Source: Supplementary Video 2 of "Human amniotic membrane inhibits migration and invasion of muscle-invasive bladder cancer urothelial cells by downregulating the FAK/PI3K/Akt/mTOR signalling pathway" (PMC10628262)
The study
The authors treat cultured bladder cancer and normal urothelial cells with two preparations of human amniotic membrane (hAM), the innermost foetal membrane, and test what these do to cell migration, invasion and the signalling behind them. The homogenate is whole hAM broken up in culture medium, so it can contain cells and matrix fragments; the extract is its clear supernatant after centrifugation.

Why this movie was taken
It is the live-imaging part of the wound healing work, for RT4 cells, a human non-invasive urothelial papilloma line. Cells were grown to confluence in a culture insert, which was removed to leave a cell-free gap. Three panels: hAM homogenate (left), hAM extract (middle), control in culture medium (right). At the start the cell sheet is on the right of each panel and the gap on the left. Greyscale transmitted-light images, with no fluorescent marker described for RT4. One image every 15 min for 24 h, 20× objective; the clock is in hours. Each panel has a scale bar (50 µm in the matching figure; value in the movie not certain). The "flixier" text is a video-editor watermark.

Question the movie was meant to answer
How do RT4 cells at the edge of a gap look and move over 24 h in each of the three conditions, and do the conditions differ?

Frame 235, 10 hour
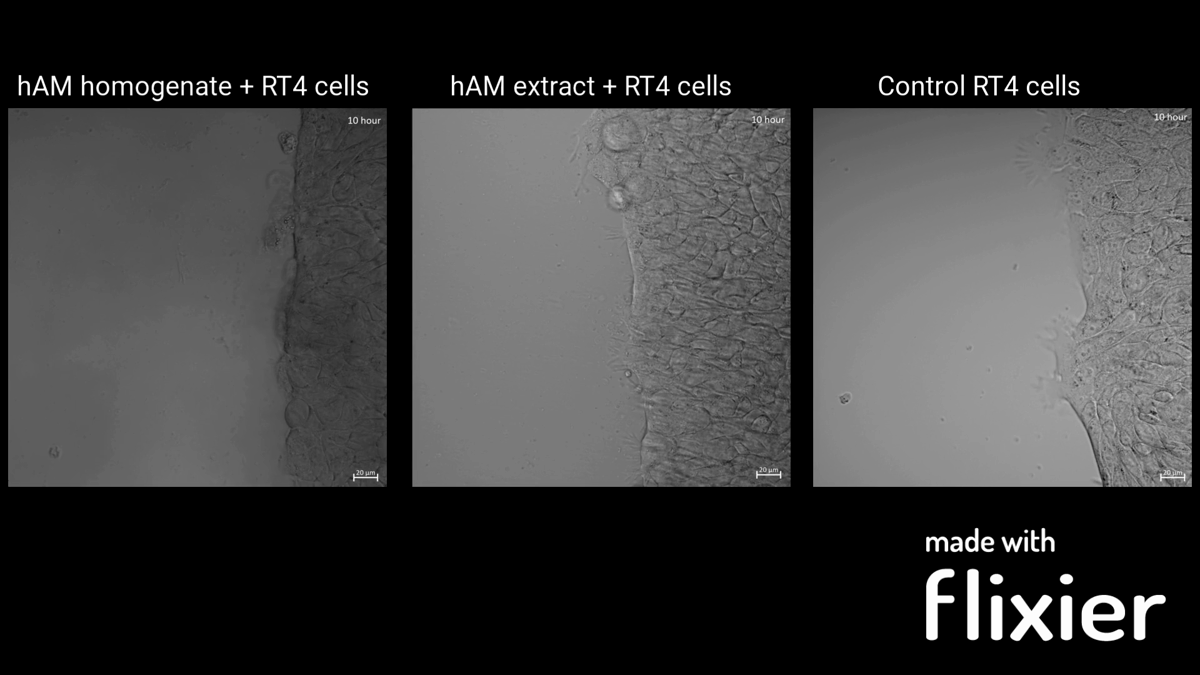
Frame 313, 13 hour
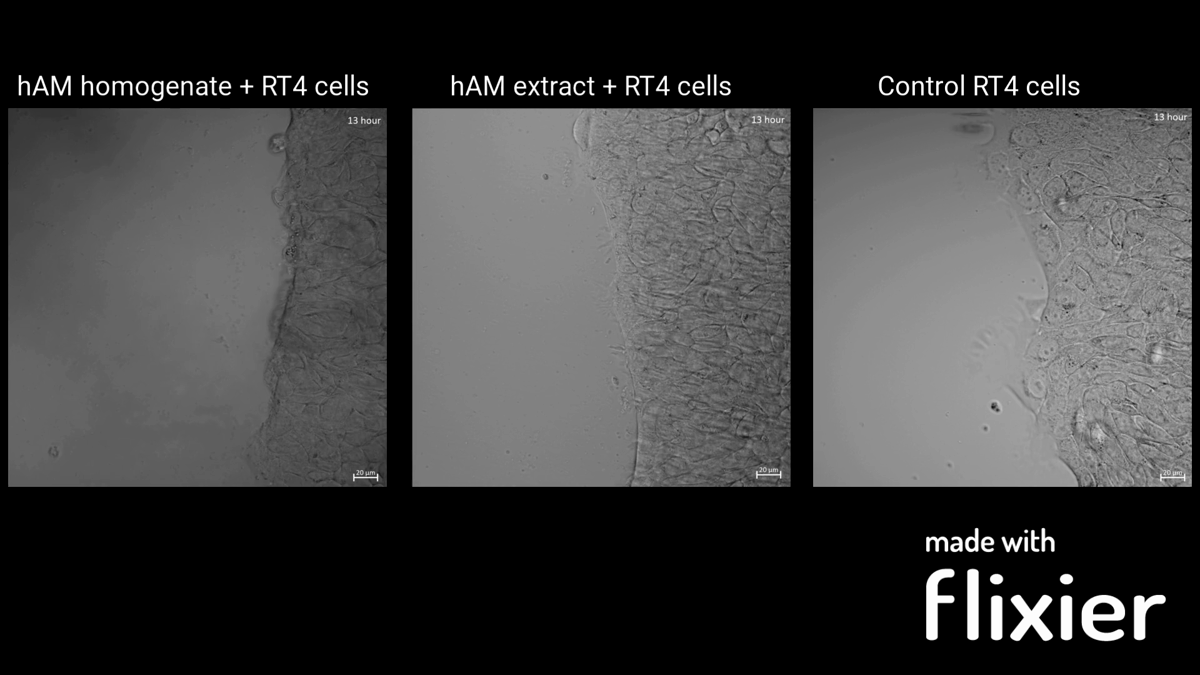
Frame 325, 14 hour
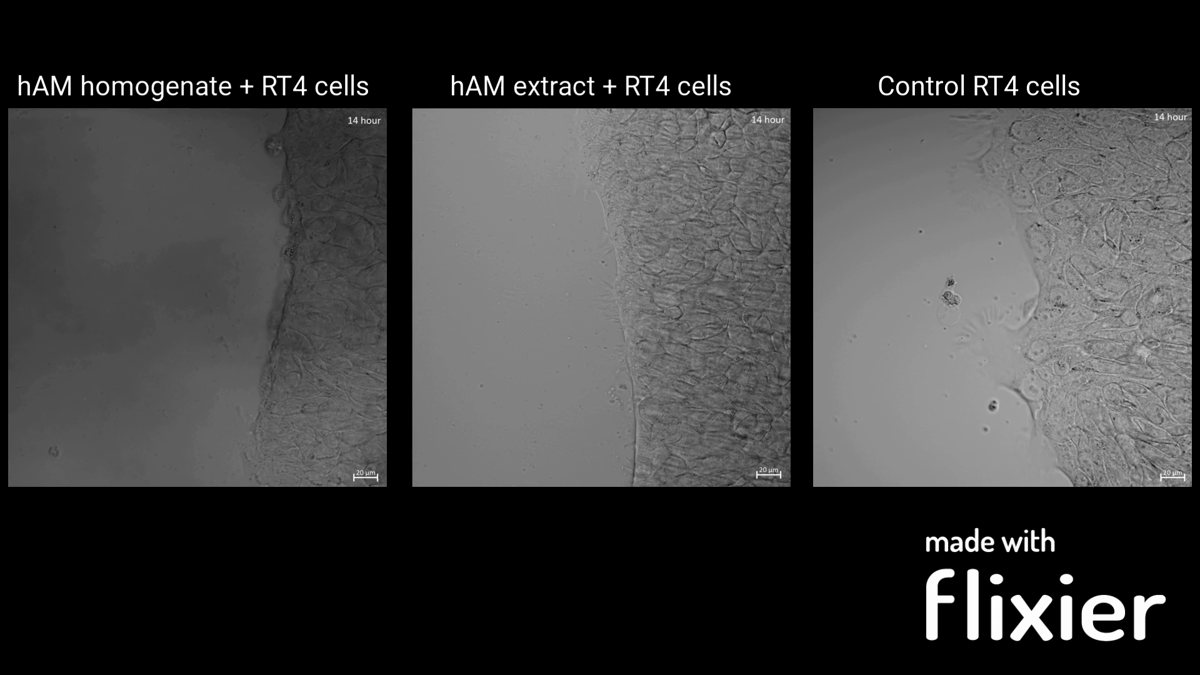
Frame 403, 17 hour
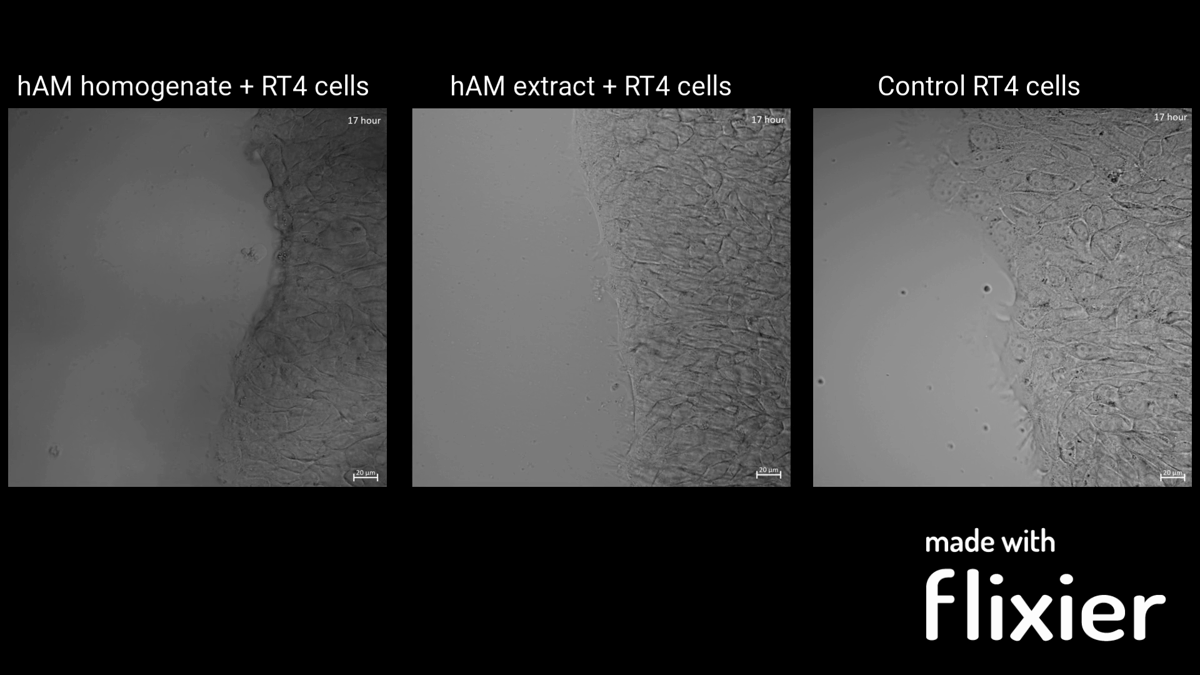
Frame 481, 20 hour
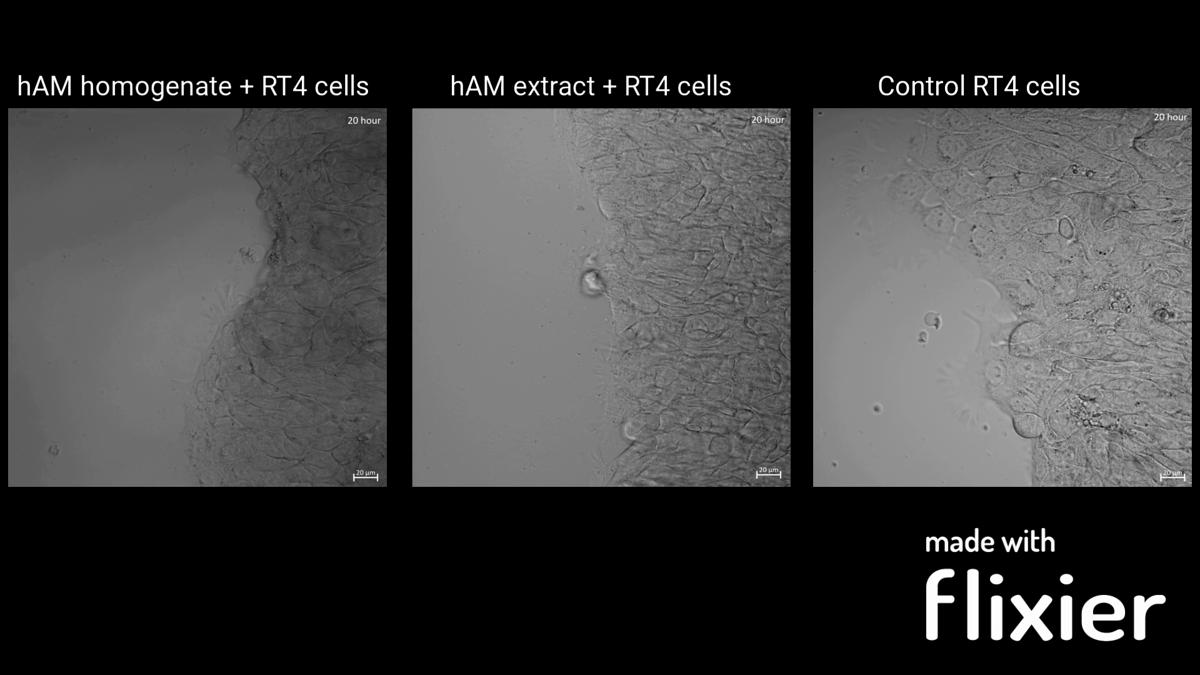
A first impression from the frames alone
The segment carrying retained material lags while both flanks advance, turning an outward bow into an inward curve. Seen: the homogenate-treated border starts with a gentle outward bulge. After about 13 h the lower flank, and later the upper border, move ahead while the segment with attached bodies stays behind. By 17-20 h that segment is a clear inward curve. A fan of fine fingers opens where the free flank meets the lagging part (about frames 449-516). Late on the segment moves a little, so the restraint is partial. Inference: insoluble amniotic material may slow the sheet locally by covering protrusive membrane, tethering cells, or engaging adhesions that no longer pull on the substrate. That would be a mechanical, contact-range effect separate from soluble factors. Weaker alternatives are locally different starting density or the original bulge shape.

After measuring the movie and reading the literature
Debris-laden edge lags, but clean edges dent too
In one filmed field of bladder papilloma cells under amniotic-membrane homogenate, the stretch of edge carrying stuck bodies falls about 50 micrometres behind its neighbours, but the clean control edge dents at least as deeply, so whether the stuck material holds the edge back is untested.

What cannot be settled comes first: there is one main clump in one RT4 homogenate field, no inert particles, no removal of a body, and no period before bodies arrived. Cause is untested.

The lag itself is seen. By hand tracing, the border at the row of the granular clump starts 12 µm ahead of its flanks, is nearly level at 8 h, and lies 13 µm behind at 12 h and 53 µm behind at 20 h. That row gains 48 µm in 24 h, against 94 µm at the top and 142 µm at the bottom. A mark on the substrate stays put after 2 h. Fine fingers fan out at the lower shoulder from about 17.6 h.

Does the attached material hold the segment back? In favour, rows carrying bodies are slower than bare rows in 7 of 8 intervals, on average 2.9 against 6.0 µm/h. But shifting the coverage pattern along the border gives an equal or larger difference in 6 of the 8, so placement is weakly informative. One body rides the advancing upper border for about nine hours while a lamella opens beside it. In the paper's Figure 3 homogenate field, bodies sit on an outward bow. In the normal-cell movie, bodies travel with the front.

Of the two RT4 panels without fragments, one, the control, forms bare inward arcs. On matched chords at 22 h they are 50-64 µm deep, against 23-49 µm with homogenate. So this shape does not need amniotic material. The other, the extract, forms no comparable lasting arc, though it moves 2 µm/h or less in 16 of 64 row-windows. The control does so in only 1 of 64. Thus the control matches the shape but not a lasting stall, which leaves room for a brake.

I favour ordinary front unevenness (about 60%): protruding convex stretches advance and smooth concave ones trail, with debris remaining where the border is quiet. This is described in other epithelia. A local brake by attached material gets about 25%. An actin cable in the dark rim is inference.

The paper reports overall closure and fewer protrusions, not local edge shape. The same group showed that homogenate sticks to RT4 cells, so retention is expected. What remains new is a coincidence in one field. Many fields, scored blind and with inert particles of matching size, would be needed.

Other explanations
1. Attached material slows the sheet locally, about 25%. For: covered rows slower in 7 of 8 intervals, 2.9 against 6.0 µm/h; homogenate sticks to RT4 cells. Against: one main clump; neighbouring rows are not independent; the mask ranks first in 2 of 8 intervals; the upper body rides a moving border; in the Figure 3 homogenate field bodies sit on an outward bow; control makes deeper bare arcs on matched chords at 22 h.
2. Bodies remain where the border is not protruding (reverse order); counted within the main 60%. For: the lower bodies go as crawling starts, and the upper body is shifted as a lamella appears beside it. Against: no baseline; order cannot be fixed.
3. Local density or layering difference, about 10%. For: slow flow 60-100 px behind the edge. Against: a held edge would also slow the tissue behind it; density was not measured.
4. Original bulge levelling out, about 3% alone: it accounts for 0-8 h, not the overshoot to +53 µm.
5. Drift, focus or tracing artefact, about 2%: ring stationary after 2 h.

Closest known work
PMC8267883 (opened), nearest for the material: hAM homogenate adheres strongly to RT4 and T24 cells, not to NPU, and is suggested to coat cells and hinder substrate binding. Same: retention on RT4. Differs: fixed samples, no edge motion.
PMC12527913 (opened), nearest for the shape: lamellipodial crawling at convex edges and purse-string movement at concave edges, including spontaneous colony edges. Differs: MDCK, no particles.
PMC6110746 (opened): leaders arise at intervals set by the force correlation length. Same: uneven front without obstacle. Differs: no debris.
PMC10482382, PMC4831833 (not opened; abstracts): curvature or starting geometry sets migration mode or edge speed.
Left as new: only the coincidence, in one live field, of a retained homogenate clump with a lagging RT4 arc. Four searches for debris or particles slowing a wound edge returned no such report.

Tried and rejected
Automatic border trace in the homogenate panel (includes attached bodies), replaced by hand tracing. Comparing arcs on unequal chords, replaced by matched chords; the methods still differ (hand for homogenate, automatic for control and extract). My first draft said the control border stalls as hard as the clump segment; the row-window count (1 of 64) does not bear that out and the claim is withdrawn. Flow in the blank gap as a drift check (erratic), replaced by ring matching. Coverage against speed was run, but neighbouring rows are dependent and annotation was not blind.

